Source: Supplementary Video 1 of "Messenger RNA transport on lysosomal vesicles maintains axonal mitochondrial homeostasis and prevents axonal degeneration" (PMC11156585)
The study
The authors ask how messenger RNAs get into axons and whether lysosome-related vesicles have any part in it. They use human neurons derived from induced pluripotent stem cells (i3Neurons), and compare wild-type cells with cells lacking subunits of BORC, a complex that couples lysosomes to kinesin motors.

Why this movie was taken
It is the wild-type live recording for RPS7, an mRNA encoding a ribosomal protein. RPS7 carries 24 PP7 stem-loops, bound by a PP7 coat protein fused to HaloTags and labelled with the dye JF646 (magenta). LAMP1-mNeonGreen (LAMP1-NG, green) marks lysosome-related vesicles. Three stacked strips show the same axon region: RPS7, LAMP1-NG and the merge, where overlap looks white. White arrowheads were added by the authors. Neurons were grown on glass coverslips (25 d per the caption) and imaged by spinning-disk confocal for 60 s (200 ms exposures, no delay). No clock or scale bar is seen in the frames checked. Axon orientation is random, so left or right cannot be read as towards or away from the cell body.

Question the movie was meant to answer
How do the RPS7 and LAMP1 signals behave in the axon over one minute, and what relation, if any, is there between them?

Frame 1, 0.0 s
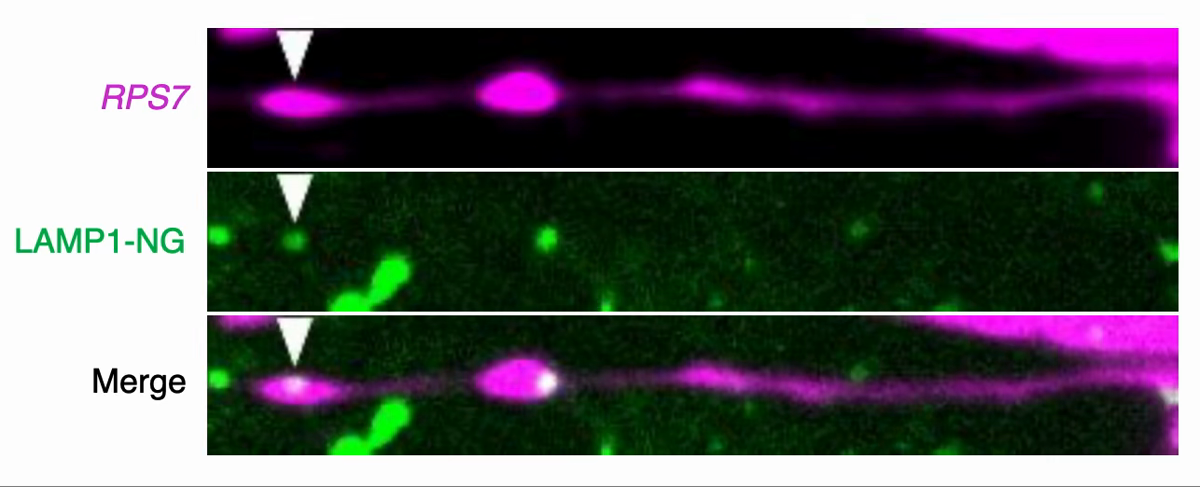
An axon makes some proteins locally, so mRNAs such as RPS7 must travel out from the cell body in ribonucleoprotein particles. Long-range transport runs on microtubules: kinesins generally carry cargo outward and dynein carries it back. Lysosome-related vesicles use the same tracks, with BORC helping couple them to kinesin through ARL8. In other systems RNA granules can hitchhike on such vesicles, and the experiment asks whether RPS7 does so here. If it does, both signals should move and pause together; a single overlap could be chance in so thin a process.

At the start, this wild-type axon holds RPS7 reporter signal along a faint, continuous shaft, concentrated in two bright swellings and a weaker elongated one. The coat protein labels RPS7 but may also be present unbound, so the large swellings could be mRNA-rich accumulations or simply cytoplasm-filled varicosities. A small LAMP1 vesicle sits within the arrowed swelling and a brighter one at the edge of the larger swelling, whereas the elongated one has no clear LAMP1 partner. The association is therefore partial. LAMP1 vesicles lying off the shaft probably belong to neighbouring neurites with little reporter. One frame cannot show whether the paired signals are attached or moving.

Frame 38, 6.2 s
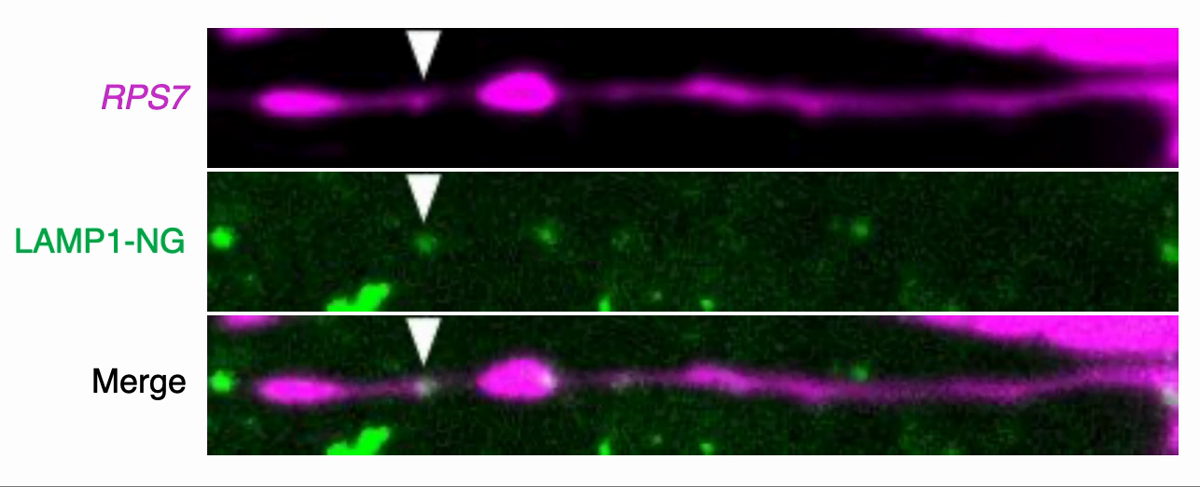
The axon is now moving a small amount of RPS7 together with a LAMP1 vesicle, as expected if the mRNA rides on a lysosome-related vesicle. The arrowed vesicle slides to the edge of its swelling by 2–3 s, then leaves along the shaft toward the larger swelling, in one direction but at uneven speed. Once clear of the swelling, from about 4 s, a faint RPS7 punctum forms over it and stays with it. Meanwhile an unmarked RPS7 peak gathers in the shaft just beyond the larger swelling, and by 5–6 s it moves the same way with a dim LAMP1 vesicle of its own.

The swelling itself stays put and keeps most of its signal, so it is not the cargo; it is probably a varicosity holding mRNA, unbound coat protein or both. Directed travel suggests a motor on microtubules, but kinesin and dynein cannot be distinguished without knowing axon polarity. Shared movement makes chance overlap less likely, though a vesicle pushing through a thin shaft could locally bulge reporter-filled cytoplasm. The vesicle at the larger swelling remains but dims, possibly by leaving focus.

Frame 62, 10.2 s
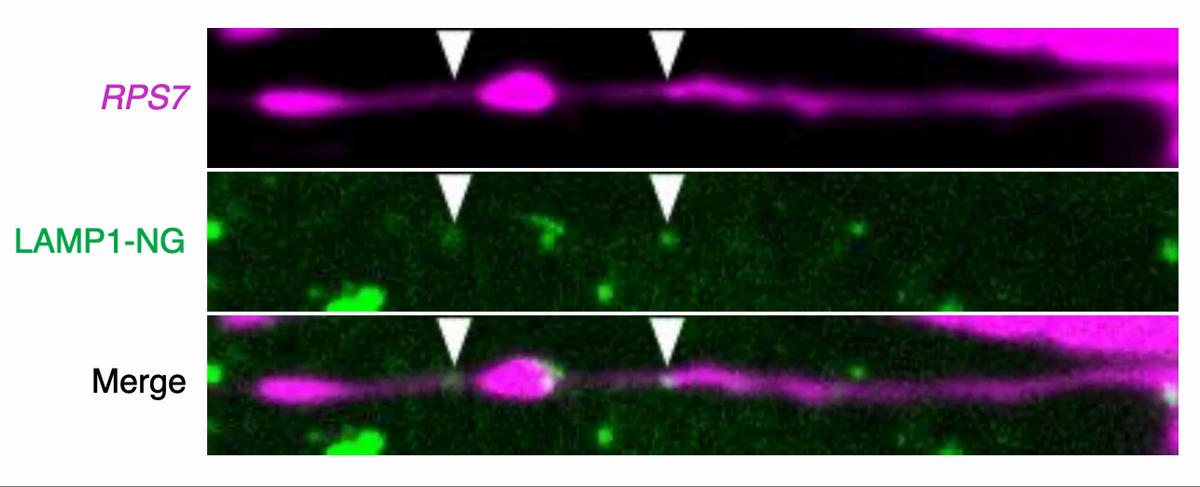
The axon now shows two LAMP1 vesicles carrying faint RPS7 signal in the same direction, so the pairing is not unique to the first vesicle. The first barely advances from 6 to 9 s, and its RPS7 punctum pauses with it, which favours physical attachment over chance overlap. It then moves on toward the larger swelling; by 10.2 s both its signals fade, probably because the pair is leaving focus, although RPS7 detachment cannot be excluded.

The second, very faint vesicle lingers beyond the larger swelling with weak RPS7 signal, sharpens at 9.6 s, then jumps to the near end of the elongated swelling with a small RPS7 spot. Such stop-and-go travel fits motors intermittently engaging microtubules. The swellings stay fixed, ruling out drift.

An elongated LAMP1 carrier, perhaps a tubule or a vesicle blurred by speed, crosses beside the larger swelling without visible RPS7, probably in a neighbouring neurite. The vesicle at that swelling stays in place and sharpens again, so its earlier dimming was probably focus.

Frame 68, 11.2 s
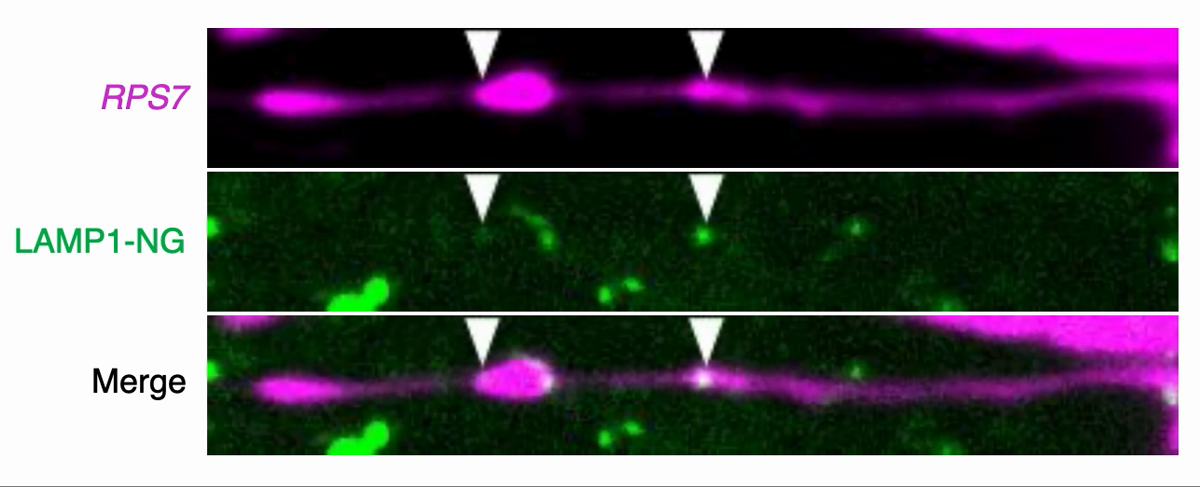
The second LAMP1 vesicle now carries a brighter RPS7 spot into the elongated swelling, strengthening the case for a shared ride. Between 10.2 and 11.2 s both signals advance together in one step, in the same direction as before. The swelling's near edge, where the RPS7 spot had been, dims as the spot advances, as expected if RPS7 moves with the vesicle. The brightening probably reflects better focus plus overlap with signal already in the swelling, so it need not mean that more mRNA has loaded.

The first vesicle reaches the near edge of the larger swelling, but its LAMP1 is barely detectable and any RPS7 with it merges into the swelling, so continued pairing cannot be judged there.

The elongated LAMP1 carrier now looks continuous with the vesicle at that swelling, trailing back along its margin. It may therefore be a tubule from that vesicle, making my neighbouring-neurite reading less secure.

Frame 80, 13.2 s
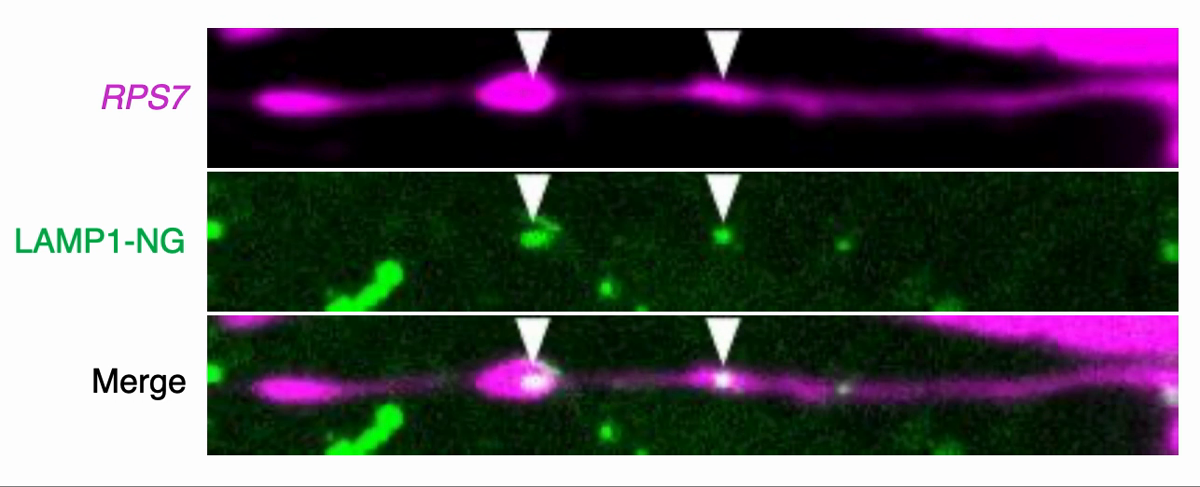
The axon carries the first LAMP1 vesicle through the larger swelling, so this varicosity does not block transport. The vesicle regains clear signal just inside the near end by 12.2 s, then lies near the far end by 13.2 s, keeping its direction. Its final brightness may combine better focus with overlap by a faint LAMP1 patch already there. Any RPS7 riding with it is hidden by the swelling's own signal, so the overlap here is weak evidence for attachment.

The second vesicle creeps onward within the elongated swelling, still coinciding with RPS7. Its slower progress could reflect crowding or intermittent motor engagement, and the two vesicles' different speeds suggest each is driven separately.

The elongated LAMP1 carrier lies across the shaft just beyond the larger swelling at 12.2 s, without visible RPS7, while faint LAMP1 stays at the swelling's far edge. The carrier and the vesicle resident at that edge are therefore probably separate, which again favours a carrier in a neighbouring neurite. Not every LAMP1 carrier has detectable RPS7. LAMP1 along the swelling's margin at 13.2 s may be this carrier again.

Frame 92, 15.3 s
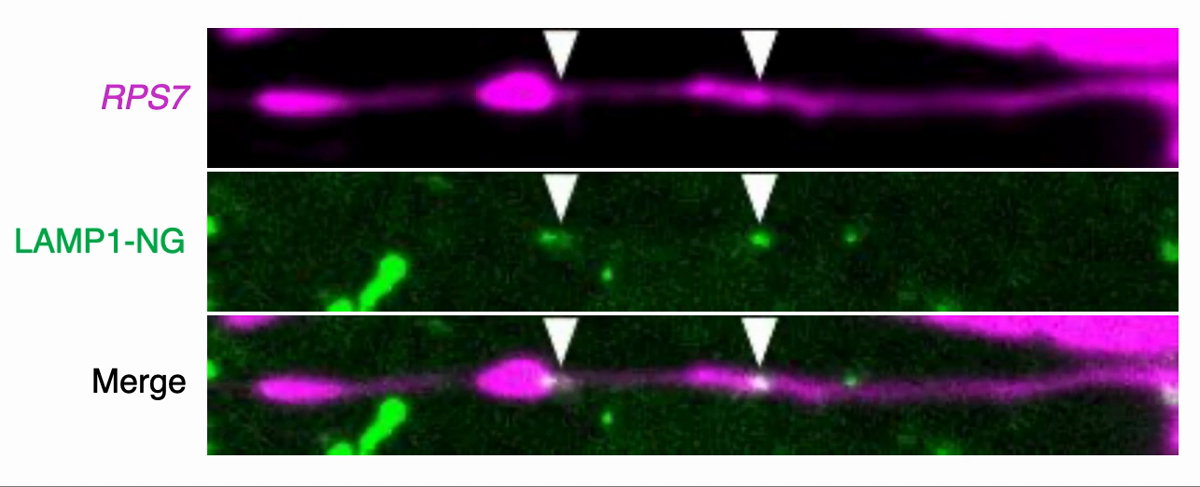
The axon now shows the second LAMP1 vesicle drawing an RPS7 spot out of the elongated swelling, which is stronger evidence for shared transport than overlap inside it. The vesicle advances by 14.2 s and again by 15.3 s, and an RPS7 bulge travels with it as a separate peak while the rest of the signal stays behind. Probably only a small fraction of the local RPS7 is riding, though a vesicle displacing reporter-filled cytoplasm remains possible.

The first vesicle reaches the far edge of the larger swelling by 14.2 s. By 15.3 s its LAMP1 is dimmer and stretched into the shaft, perhaps blurred by movement as it leaves, with faint RPS7 overlap too close to the swelling to prove cargo. A fainter LAMP1 vesicle farther along lies at the shaft's edge, moves only slightly and has no distinct RPS7 spot.

A new image appears only about once a second, so shorter pauses cannot be judged.

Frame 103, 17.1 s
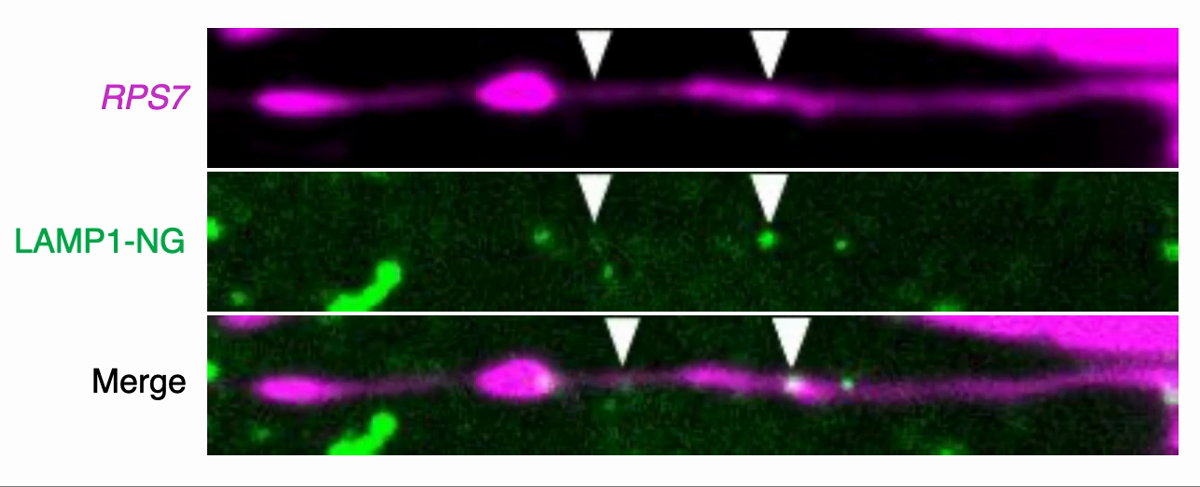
The axon now carries the first vesicle into the thin shaft beyond the larger swelling while a separate LAMP1 patch stays at the swelling's far edge. The stretched LAMP1 signal at 15.3 s was therefore probably two structures, a departing vesicle beside a resident one, rather than one vesicle blurred by movement; one vesicle splitting is less likely but possible. The departing LAMP1 is faint by 16.4 s, yet a weak RPS7 peak now stands over it in a stretch of shaft that held little before, and both lie farther along by 17.1 s. The first vesicle probably still carries RPS7 out of the swelling, although the peak is broad and displaced cytoplasm could contribute.

The second vesicle advances a little by 16.4 s, then farther in the merge by 17.1 s, reaching the bend beyond the elongated swelling. It still overlaps RPS7, consistent with continued co-transport, although signal already at the bend weakens that evidence. The fainter vesicle ahead only jitters, perhaps tethered or between motor runs.

The merge updates separately from the single-channel strips, so mismatches between strips here do not indicate detachment.

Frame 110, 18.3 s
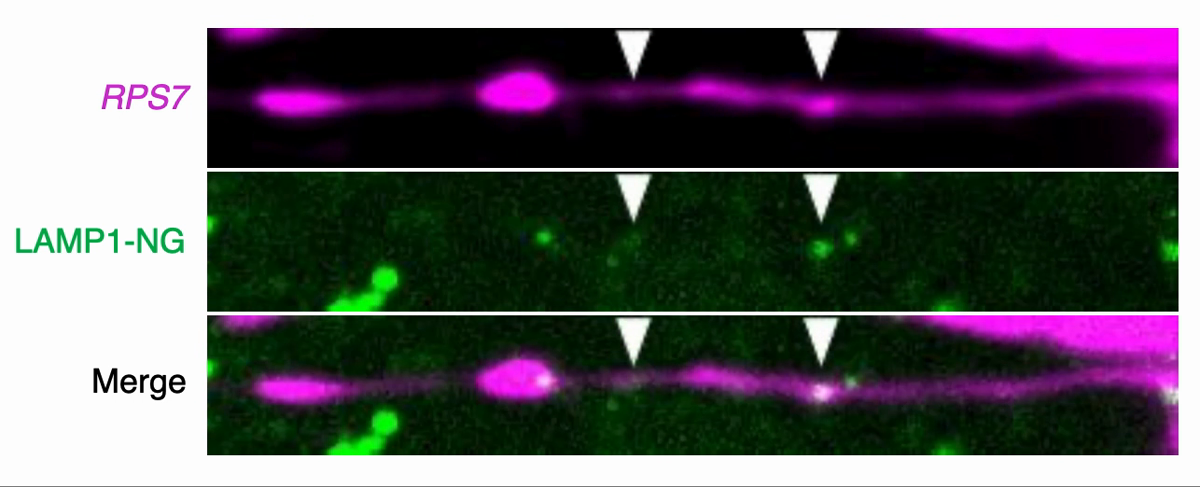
The axon now carries the second LAMP1 vesicle around the bend with a compact RPS7 spot, which strengthens the case for co-transport. By 17.3 s the RPS7 peak has left its place in the far end of the elongated swelling, which dims, and the bend brightens as the vesicle arrives. By 18.3 s both have moved farther, the vesicle following the shaft's curve and the RPS7 spot now rounder and directly over it. Signal already at the bend may add to the peak, but a stationary pool alone would not explain this sequence. Local displacement of reporter-filled cytoplasm remains possible. The vesicle is closing on the fainter one ahead, which hardly moves, again suggesting independently driven vesicles.

The first vesicle continues along the thin shaft. Its LAMP1 is faint, but the RPS7 peak strengthens and moves on with it by 18.3 s, slightly behind, so it very probably still carries mRNA. A small off-shaft LAMP1 spot has come up to the shaft's margin just behind it. The resident LAMP1 patch remains at the larger swelling's edge, supporting two separate structures there.

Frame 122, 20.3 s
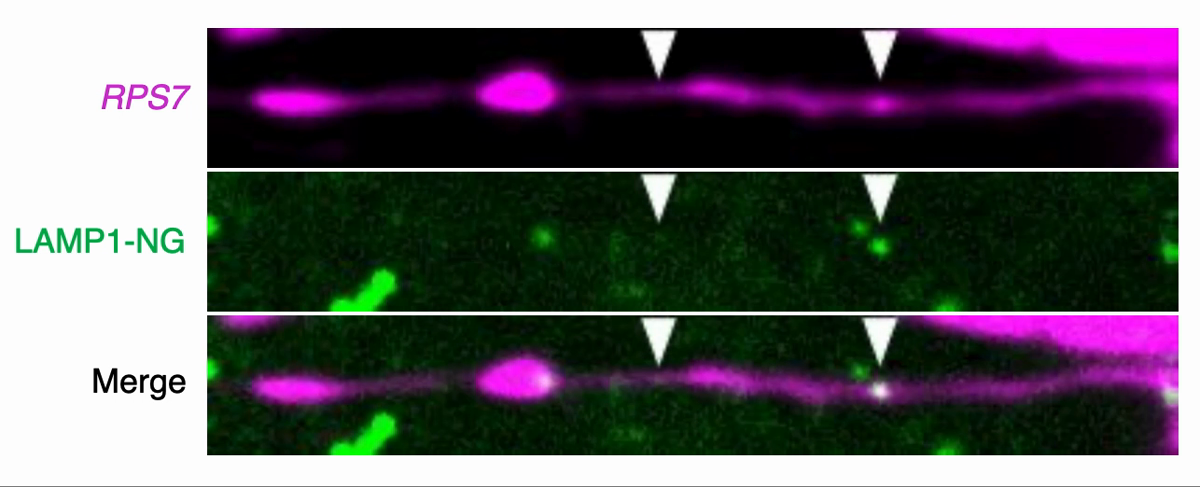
The axon now moves the second LAMP1 vesicle past the fainter one, with its RPS7 spot still travelling with it. By 19.3 s the pair has left the bend and drawn level with the fainter vesicle. By 20.3 s it lies beyond it on the thin shaft, with RPS7 as a compact peak directly over LAMP1, while the bend keeps only a weaker residue. A stationary RPS7 pool at the bend therefore cannot explain the overlap, and the case for co-transport grows, although local displacement of reporter-filled cytoplasm is still not excluded.

The fainter vesicle barely shifts and has no RPS7 peak of its own. It sits at the shaft's margin, so it may be held on a separate track or belong to an adjacent neurite; either way, it does not visibly obstruct the moving pair.

The RPS7 around the first vesicle becomes two weak peaks at 19.3 s, on either side of its faint LAMP1. By 20.3 s the leading peak lies near faint LAMP1 closer to the elongated swelling, and the trailing one beside a second LAMP1 haze. One carrier may have divided, or another entered, perhaps the off-shaft spot; signal this weak and out of focus cannot decide.

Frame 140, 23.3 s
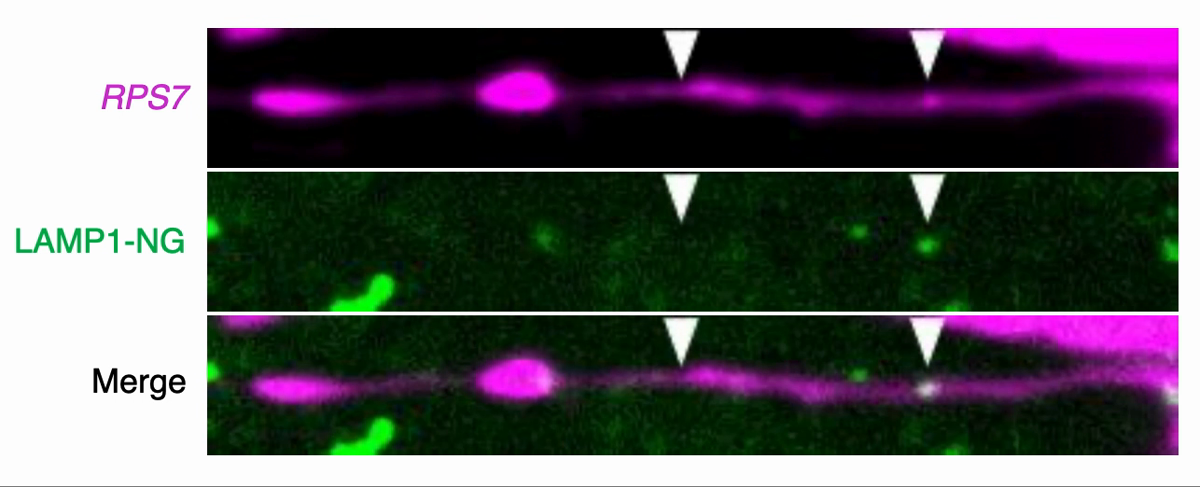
The second LAMP1 vesicle keeps carrying its RPS7 spot along the thin shaft, the clearest stretch of co-transport so far because no nearby swelling can supply the overlap. The pair makes a longer advance by 21.3 s, a shorter one by 22.3 s and a somewhat longer one by 23.3 s, and the shaft it leaves behind keeps no RPS7 peak. Matching uneven progress suggests a shared motor-driven ride, although a moving bulge of reporter-filled cytoplasm remains possible. Both signals weaken together at 23.3 s, probably because the pair is shifting focus; mRNA release would not explain the LAMP1 loss.

The fainter vesicle stays behind as the gap widens, so passing it did not link the two, and independent tethering or a separate neurite still fits.

The leading RPS7 peak of the first vesicle waits just short of the elongated swelling, while faint LAMP1 edges ahead with the authors' arrowhead and then sinks to background. The vesicle may have run ahead of its RPS7, or both may be too far out of focus to compare. The trailing RPS7 peak stays separate and creeps forward.

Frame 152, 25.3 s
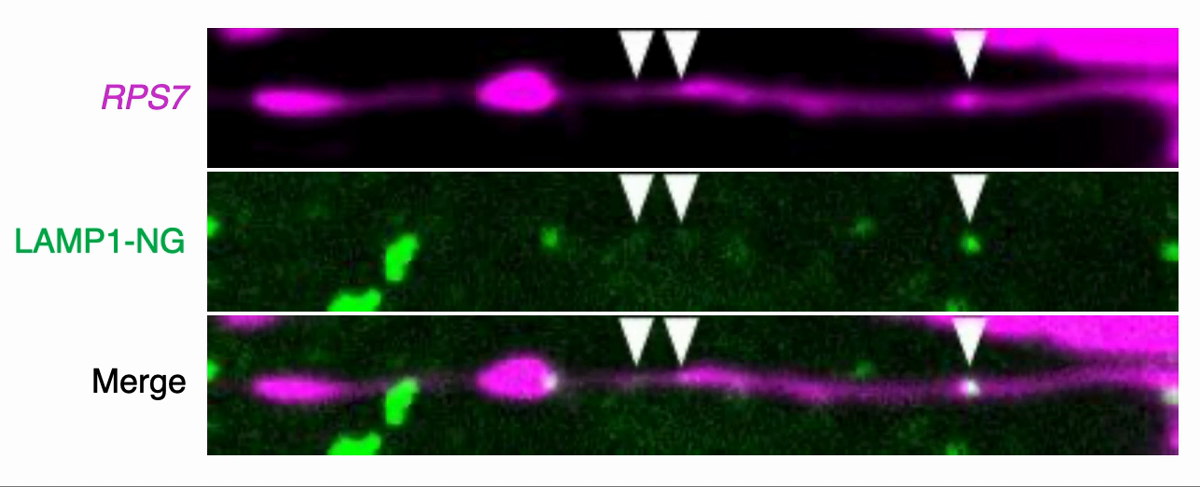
The axon keeps carrying the second LAMP1 vesicle and its RPS7 spot along the thin shaft. The pair has advanced by 24.3 s and again by 25.3 s, in the same direction and still overlapping. Both signals recover brightness together, supporting my earlier reading that their shared dimming at 23.3 s was a focus shift, not cargo loss. The fainter vesicle stays behind and dims without gaining an RPS7 peak.

A third arrowhead appears in the shaft between the larger and elongated swellings, over the trailing RPS7 peak. By 25.3 s that peak has crept forward with faint LAMP1 just ahead of its centre, so this is probably a dim, out-of-focus vesicle with its own RPS7. The first vesicle's RPS7 steps to the near tip of the elongated swelling, and faint LAMP1 reappears there with it, so the two probably stayed together. The resident LAMP1 at the larger swelling's far edge is sharper but stays put.

An elongated LAMP1 carrier crosses the shaft between the arrowed and larger swellings by 24.3 s, then appears as two pieces at 25.3 s. It may have divided, or a thin link may have left focus. It is far brighter than the travelling vesicles yet adds no RPS7 peak, so neither crossing the axon nor leakage between channels produces the paired signal.

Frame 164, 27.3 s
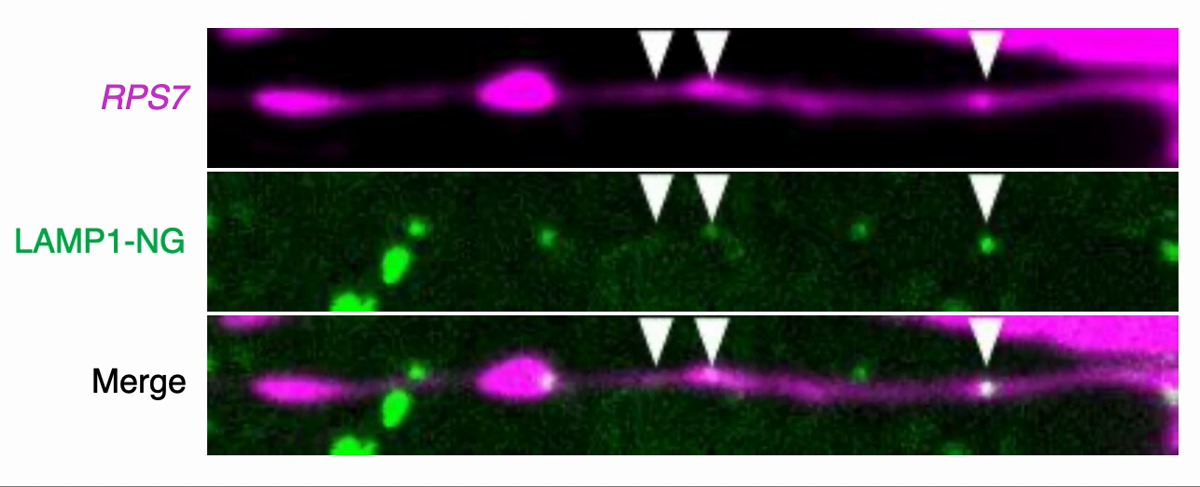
The axon now shows the first LAMP1 vesicle again, inside the near end of the elongated swelling, with RPS7 gathered at the same place. By 26.3 s RPS7 there is drawn into a compact peak and a weak LAMP1 spot emerges at its leading side; by 27.3 s both lie a little farther in. As the RPS7 reached the swelling along the shaft, this supports the case that the vesicle still carries mRNA. The swelling already holds RPS7, however, so a peak leaving with the vesicle would be more convincing, as the second vesicle's was.

The second pair creeps on along the thin shaft, both signals advancing together by a small step, consistent with sustained attachment. The third candidate shows only faint LAMP1, but its RPS7 peak moves along the shaft with it at 26.3 and 27.3 s, slightly behind, which supports a dim vesicle carrying mRNA.

The elongated LAMP1 carrier now has a small piece clearly separated at the far margin of the shaft, moving away from the larger one. That favours fission, or two touching vesicles parting, over a thin link lost from focus. Neither piece has an RPS7 peak.

